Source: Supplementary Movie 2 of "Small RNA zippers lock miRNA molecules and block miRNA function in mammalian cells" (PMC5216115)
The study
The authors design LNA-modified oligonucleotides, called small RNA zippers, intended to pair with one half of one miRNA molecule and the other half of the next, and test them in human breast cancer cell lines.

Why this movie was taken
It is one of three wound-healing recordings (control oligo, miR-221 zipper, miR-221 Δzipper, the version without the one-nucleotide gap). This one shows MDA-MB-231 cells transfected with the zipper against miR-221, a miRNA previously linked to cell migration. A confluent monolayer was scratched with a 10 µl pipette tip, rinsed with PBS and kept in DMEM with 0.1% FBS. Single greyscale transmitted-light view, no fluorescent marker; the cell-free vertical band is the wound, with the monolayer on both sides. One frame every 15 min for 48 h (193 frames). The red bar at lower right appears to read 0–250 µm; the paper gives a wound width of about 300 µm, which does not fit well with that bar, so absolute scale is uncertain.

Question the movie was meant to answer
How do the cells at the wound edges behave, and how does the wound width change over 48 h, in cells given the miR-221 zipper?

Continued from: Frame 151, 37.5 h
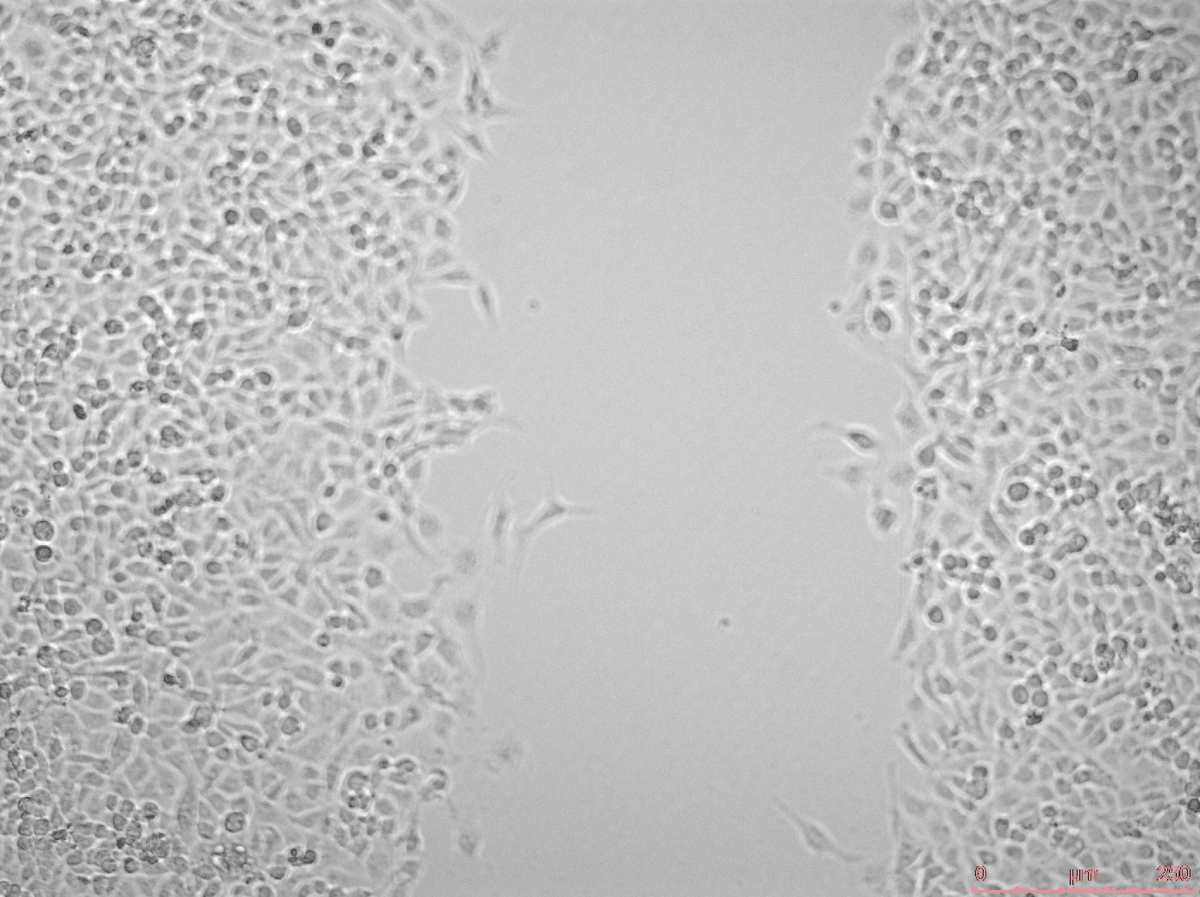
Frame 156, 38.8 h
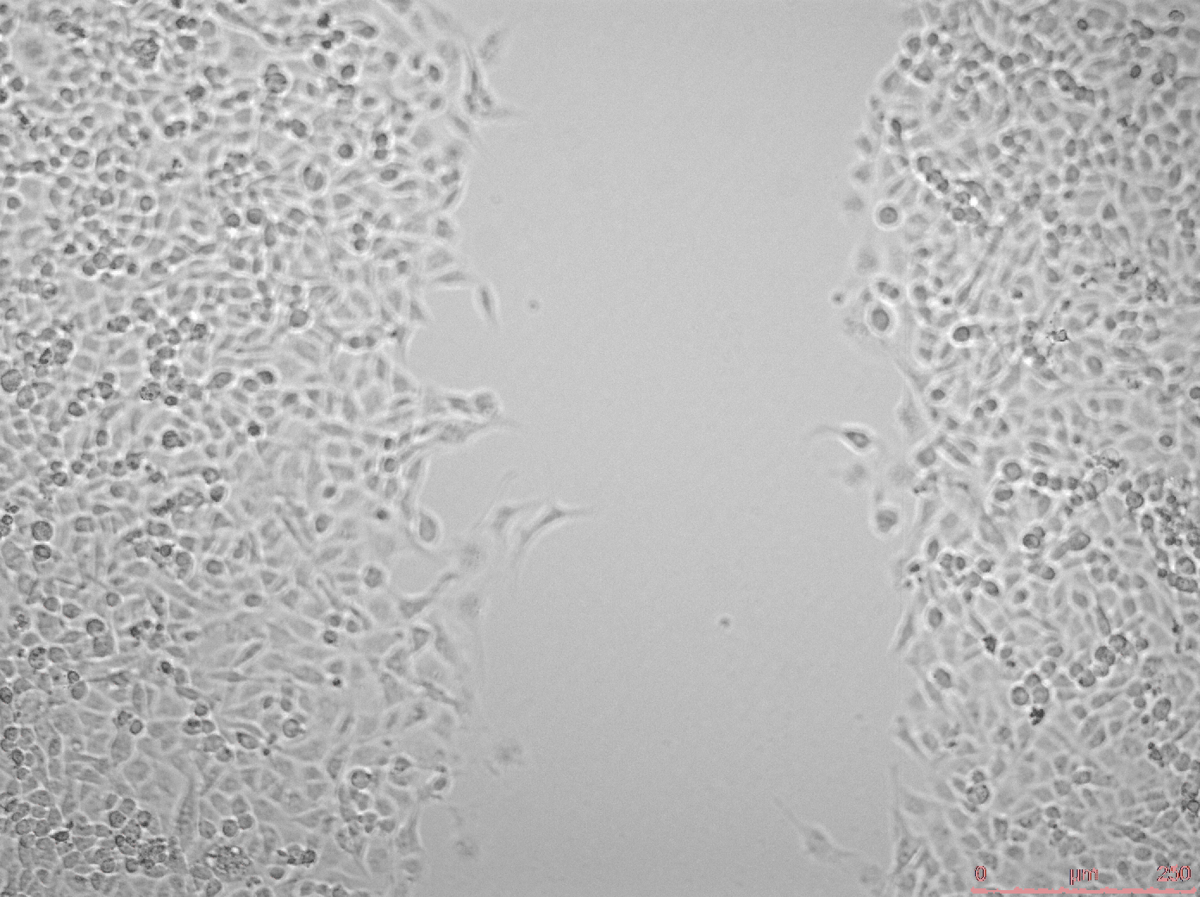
Rounding cells and remodelling, not migration, dominate, and the wound width is essentially unchanged. Deep in the right sheet, the large sphere stays whole through 38.2 h and loses its round outline by 38.8 h. A second, paler round cell comes up beside it from about 37.8 h, while the sphere is still intact, so the two are probably neighbours and a cleavage is not established. At the right margin, the higher rounded cell becomes a cleaner sphere but has not cleaved. The gap-facing oval is also uncleaved about 2 h after drawing in, longer than the hour seen in an earlier division here, so delayed mitosis or simple contraction now fits it better.

The escaped left pair reshapes without advancing: the partner broadens from an upright spindle until its edge meets the leader, which becomes a curved, elongated cell. They have probably regained contact, although transmitted light cannot show a junction. Behind them, a margin cell draws into a teardrop with a trailing tail, and the tip of the forward cluster above becomes compact, suggesting contraction or early rounding. The isolated right-margin cell keeps its process without clear body advance, so forward traction still appears weak.

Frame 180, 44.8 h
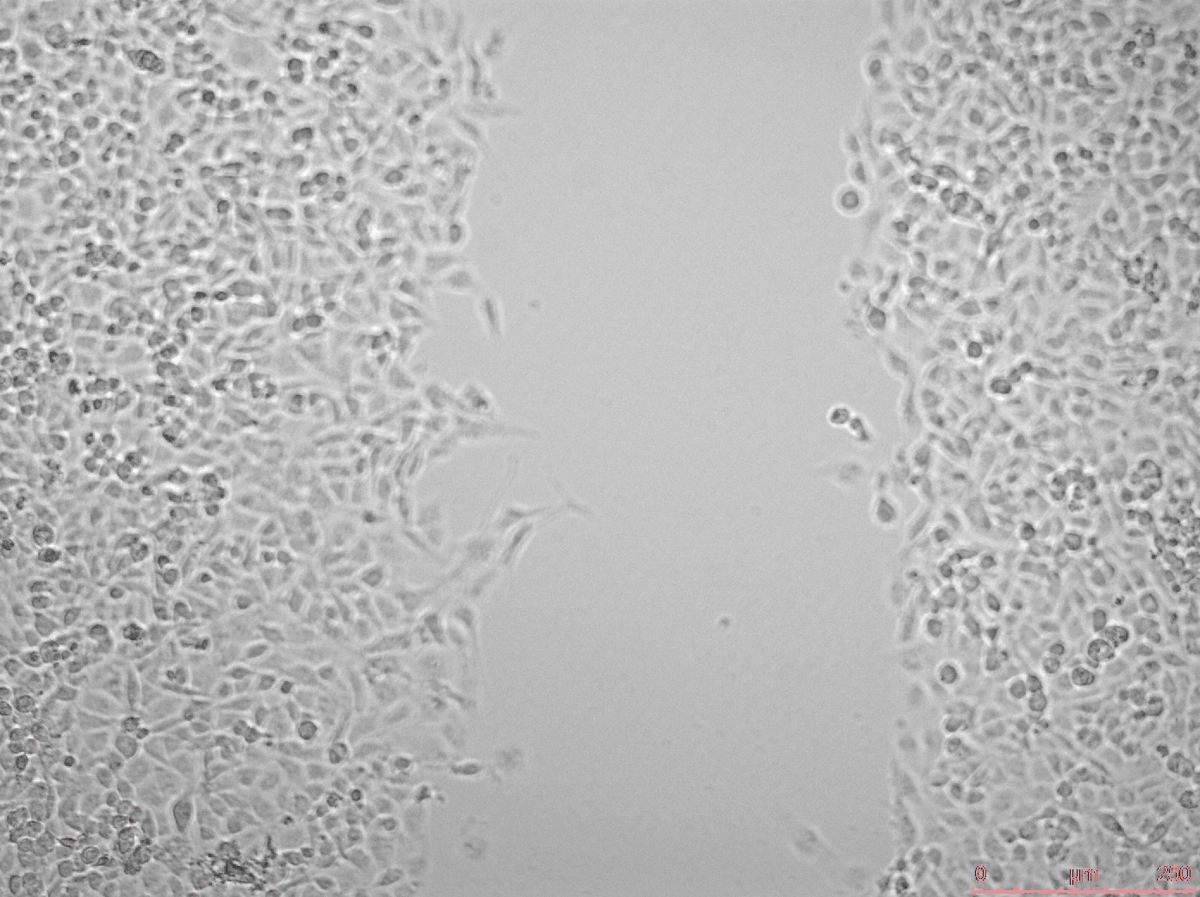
The right-margin leader gives up crawling to round, while a dividing cell of the left sheet re-forms the link to the escaped pair; the gap narrows by only 2–3% and most of it remains open. The isolated right-margin cell keeps its spindle and leading process through 42.8 h with little net travel. It then rounds into a smooth sphere by 43.5 h and becomes two unequal bodies by 44.8 h. The interval of about an hour fits division seen here before, but one body is small and irregular, so apoptotic fragmentation remains possible. Just below it, a paler spread cell keeps its own process into the gap.

Nearby, the gap-facing oval never visibly cleaves and becomes more angular by 44.8 h, favouring contraction over delayed mitosis. Higher on this edge, the earlier sphere divides at 39.5 h, and another cell rounds by 44.5 h.

On the left, a margin cell already reaching toward the escaped pair rounds by 41.5 h and cleaves at 42.2 h. One daughter then elongates along the same path while the partner of the pair draws back toward it, bridging the space by about 44 h, so the separation was temporary. The leader gains little ground, still consistent with weak traction; low serum remains an alternative to miR-221 inhibition. Behind the lower left edge, the granular giant cell spreads into loose debris from about 43.5 h, completing its death.

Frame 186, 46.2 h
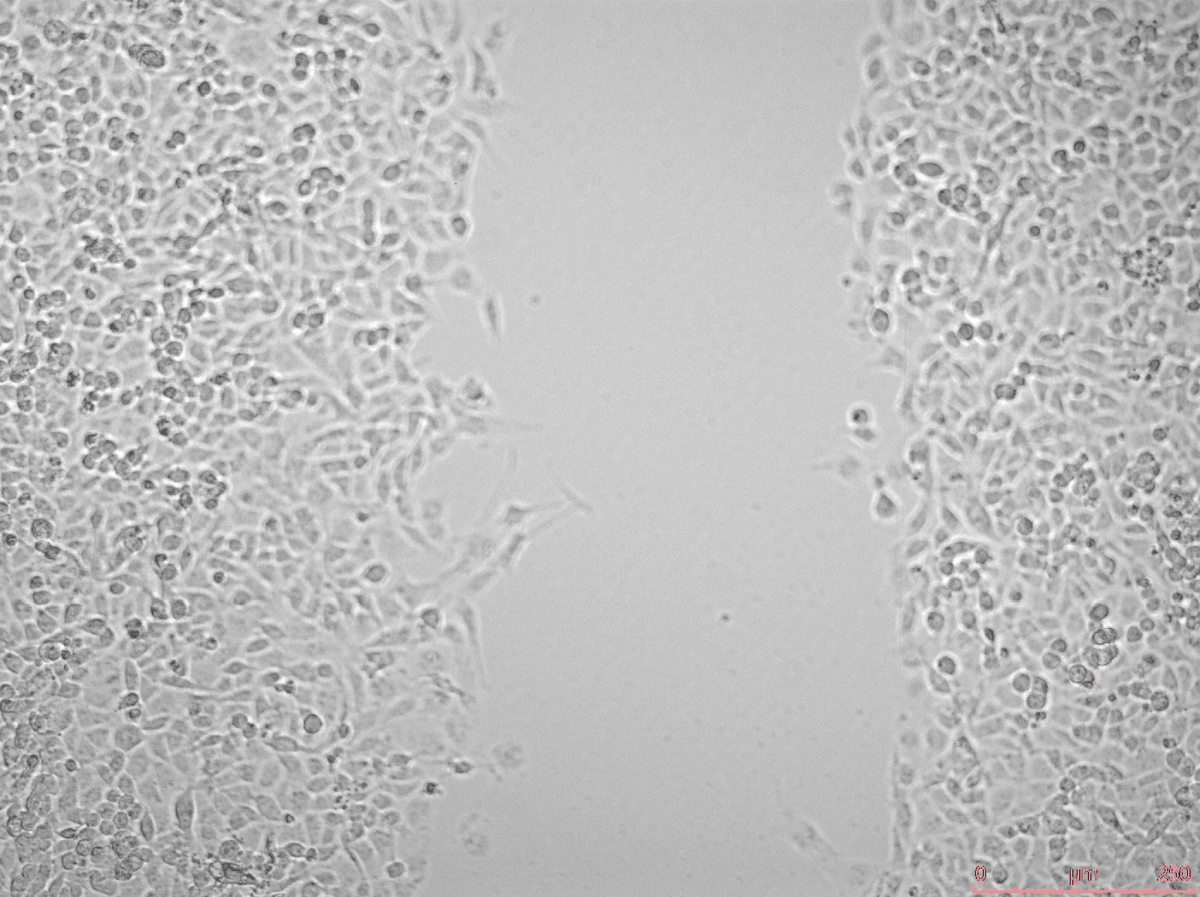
The right-margin cells complete another division, while neither edge advances measurably. High on that edge, the cell that had rounded by 44.5 h stays a smooth sphere through 45.2 h and is two touching daughters by 45.5 h, confirming mitosis. By 46.2 h the daughters are losing their bright-rimmed, rounded look, so they have probably begun to re-adhere and flatten.

Lower down, the two unequal bodies left by the right-margin leader behave differently. They shift and turn as a lumpy cluster at 45.0 h, then settle as a touching pair: the lower becomes a greyer oval by about 45.8 h while the upper stays compact and bright-rimmed. They could be daughters slow to re-adhere or a poorly attached, dying cell. The spread cell below them, which has kept its own process in the gap throughout, is a separate cell.

The left pair keeps its long processes and its bridge to the sheet but gains no clear ground. Just over 70% of the original gap remains, consistent with restrained motility; attributing this to miR-221 inhibition requires the controls.

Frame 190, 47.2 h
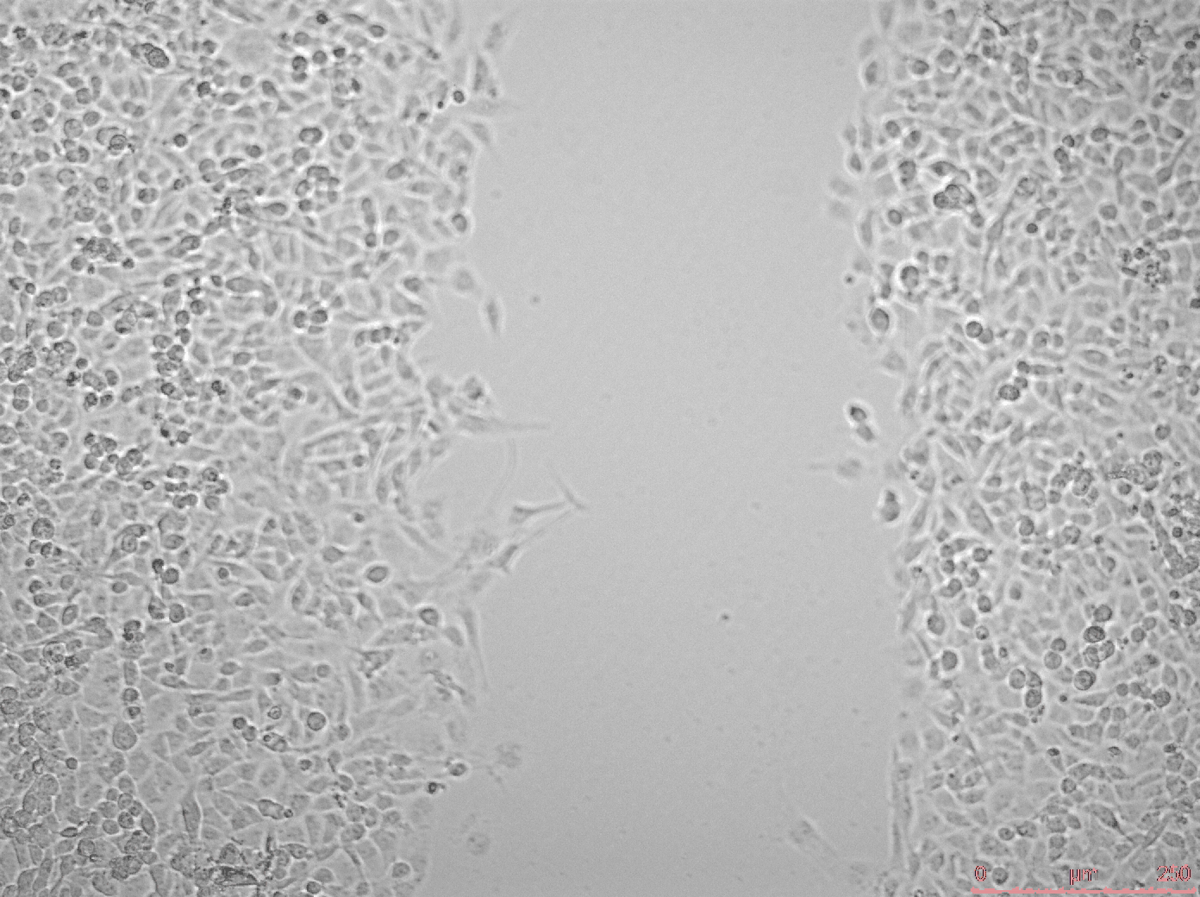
The edge cells keep changing shape and adhesion without carrying either sheet forward, so the wound width is essentially unchanged over this hour. At the right margin, the two unequal bodies change further: the upper one tapers and the lower one stays a greyer oval, while the two remain joined. That suggests tentative re-adhesion after division more than death, though neither has spread. The cell below keeps its process in the gap without advancing.

Within the right sheet, a cell rounds up by 46.8–47.0 h and is replaced by two small touching bodies at 47.2 h, very probably a division. On the upper left margin, a small dark body with fragments appears by 47.0 h, either a dying cell or drifting debris.

The escaped left pair remains branched, spread and bridged to the sheet, but its front gains no clear ground. Protrusion and adhesion therefore persist this late; what remains weak is net forward movement.

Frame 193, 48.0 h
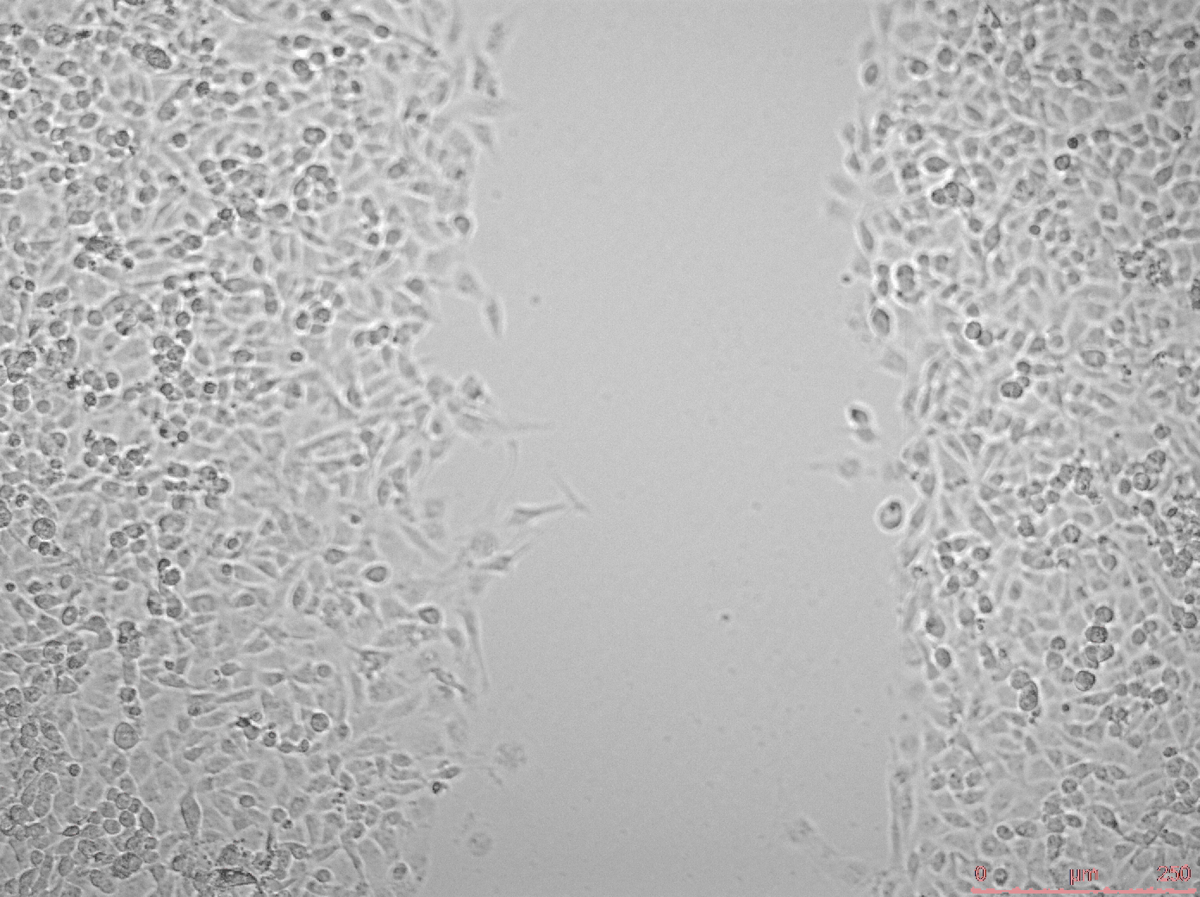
The cells end the recording as they have spent most of it, remodelling at stalled margins; over this last 45 minutes the wound width is essentially unchanged. At the right margin, the teardrop-shaped cell just outside the sheet draws in its stalk and becomes a smooth, bright-rimmed oval from 47.5 h, so it has loosened its hold on the substrate. This may be mitotic entry, but it has not cleaved, and the cell has been poorly attached for most of the recording. The gap-facing oval higher up keeps its angular shape. Of the two unequal bodies, the lower flattens while the upper stays compact, so re-adhesion is partial.

The small dark body at the upper left margin has gone by 47.5 h, favouring drifting debris over a cell dying in place.

The escaped left pair and the right-margin cell keep their processes without advancing. About 70% of the original gap remains after 48 h, against 56–60% in the control and 61–63% in the Δzipper recording. The cells can polarise, protrude and divide, but rarely sustain forward travel. The slower closure agrees with miR-221 inhibition, while low serum, shared by all three, can explain why even the control stays open; one recording per condition cannot prove the cause.

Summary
MDA-MB-231 cells have weak cell–cell coupling, so this wound can close only through individual edge cells that polarise, protrude, grip and pull, with division supplying more cells. After scratching, edge cells extended protrusions within about 2–6 h and the gap lost a tenth of its width. From about 12 h they mostly remodelled in place: the right-margin leader advanced about a cell width by 26.2 h, lost its process near 30 h, regrew it by 36–37 h, then rounded at 43.5 h and became two unequal bodies. Two left cells separated by 33.2 h but were bridged to the sheet again by about 44 h, by a daughter of a cell that divided at 42.2 h. Division continued throughout, with clear cleavages at 12.2, 21.8, 29.5, 35.2, 39.5, 42.2 and 45.5 h, alongside probable apoptosis, including a giant cell that shattered around 32 h. "Essentially unchanged" in single notes hides slow creep: between 21.0 and 48.0 h the gap lost another tenth of its starting width. Protrusion worked; sustained traction or rear release probably limited travel, though forces were not measured.

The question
Edge cells extend unevenly, often retract, and rarely carry the sheets with them. The gap keeps about 90% of its starting width at 6 h, 86% at 12 h, 82% at 21 h and 70–72% at 48 h, and never closes. The control keeps 89–91% at 6 h, 73–74% at 21 h and 56–60% at 48 h; the Δzipper keeps 90–91%, 76–80% and 61–63%. The zipper wound thus closes more slowly, but only after the first 6 h, and the control does not close either, so low serum probably sets much of the slow pace. This direction agrees with another study, where antagomiR-221 slowed scratch closure of these cells [PMC3534407]. With one recording per condition, the zipper's effect is supported but not proven. Speeds in micrometres stay uncertain: by the 250 µm bar the gap starts near 575 µm, about twice the stated 300 µm.

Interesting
1. A straight line runs beside the right wound edge, and no such line is evident in the other two recordings. By the bar, the lower third of this margin advanced only about 46 µm in 48 h and its upper third about 98 µm, against 95–135 µm across the control's right margin. The left margin differs much less: about 90 µm here, 105 µm in the control and 80 µm with Δzipper. Most of the zipper wound's extra slowness therefore comes from the lined side. A groove scored by the pipette tip could obstruct or guide cells independently of miR-221; some cells lie along it by 48.0 h. The difference is measured, the cause uncertain. Barrier inserts instead of scratching, or surface profiling, would test this.

2. Both sheets fill with more small or rounded cells while the margins creep, suggesting that crowding does not push the sheet outward. I am moderately confident, since focus changes affect cell outlines. Nuclear tracking with division blocked, plus traction force microscopy, could separate proliferation, pressure and traction.

3. Giant cells differ in fate. One cleaves by 5 h. One stays round for about 9 h, breaks into lobes at 20.0 h, re-forms a single round body by 22.5 h, turns granular and finally disperses after 43 h. Another stays round for some 17 h and then shatters. Polyploid cells may divide, fail cytokinesis and re-fuse, or die after mitotic arrest. The shape changes are clear; ploidy and arrest are guesses. H2B and caspase reporters across all three conditions would test both this and any zipper effect.

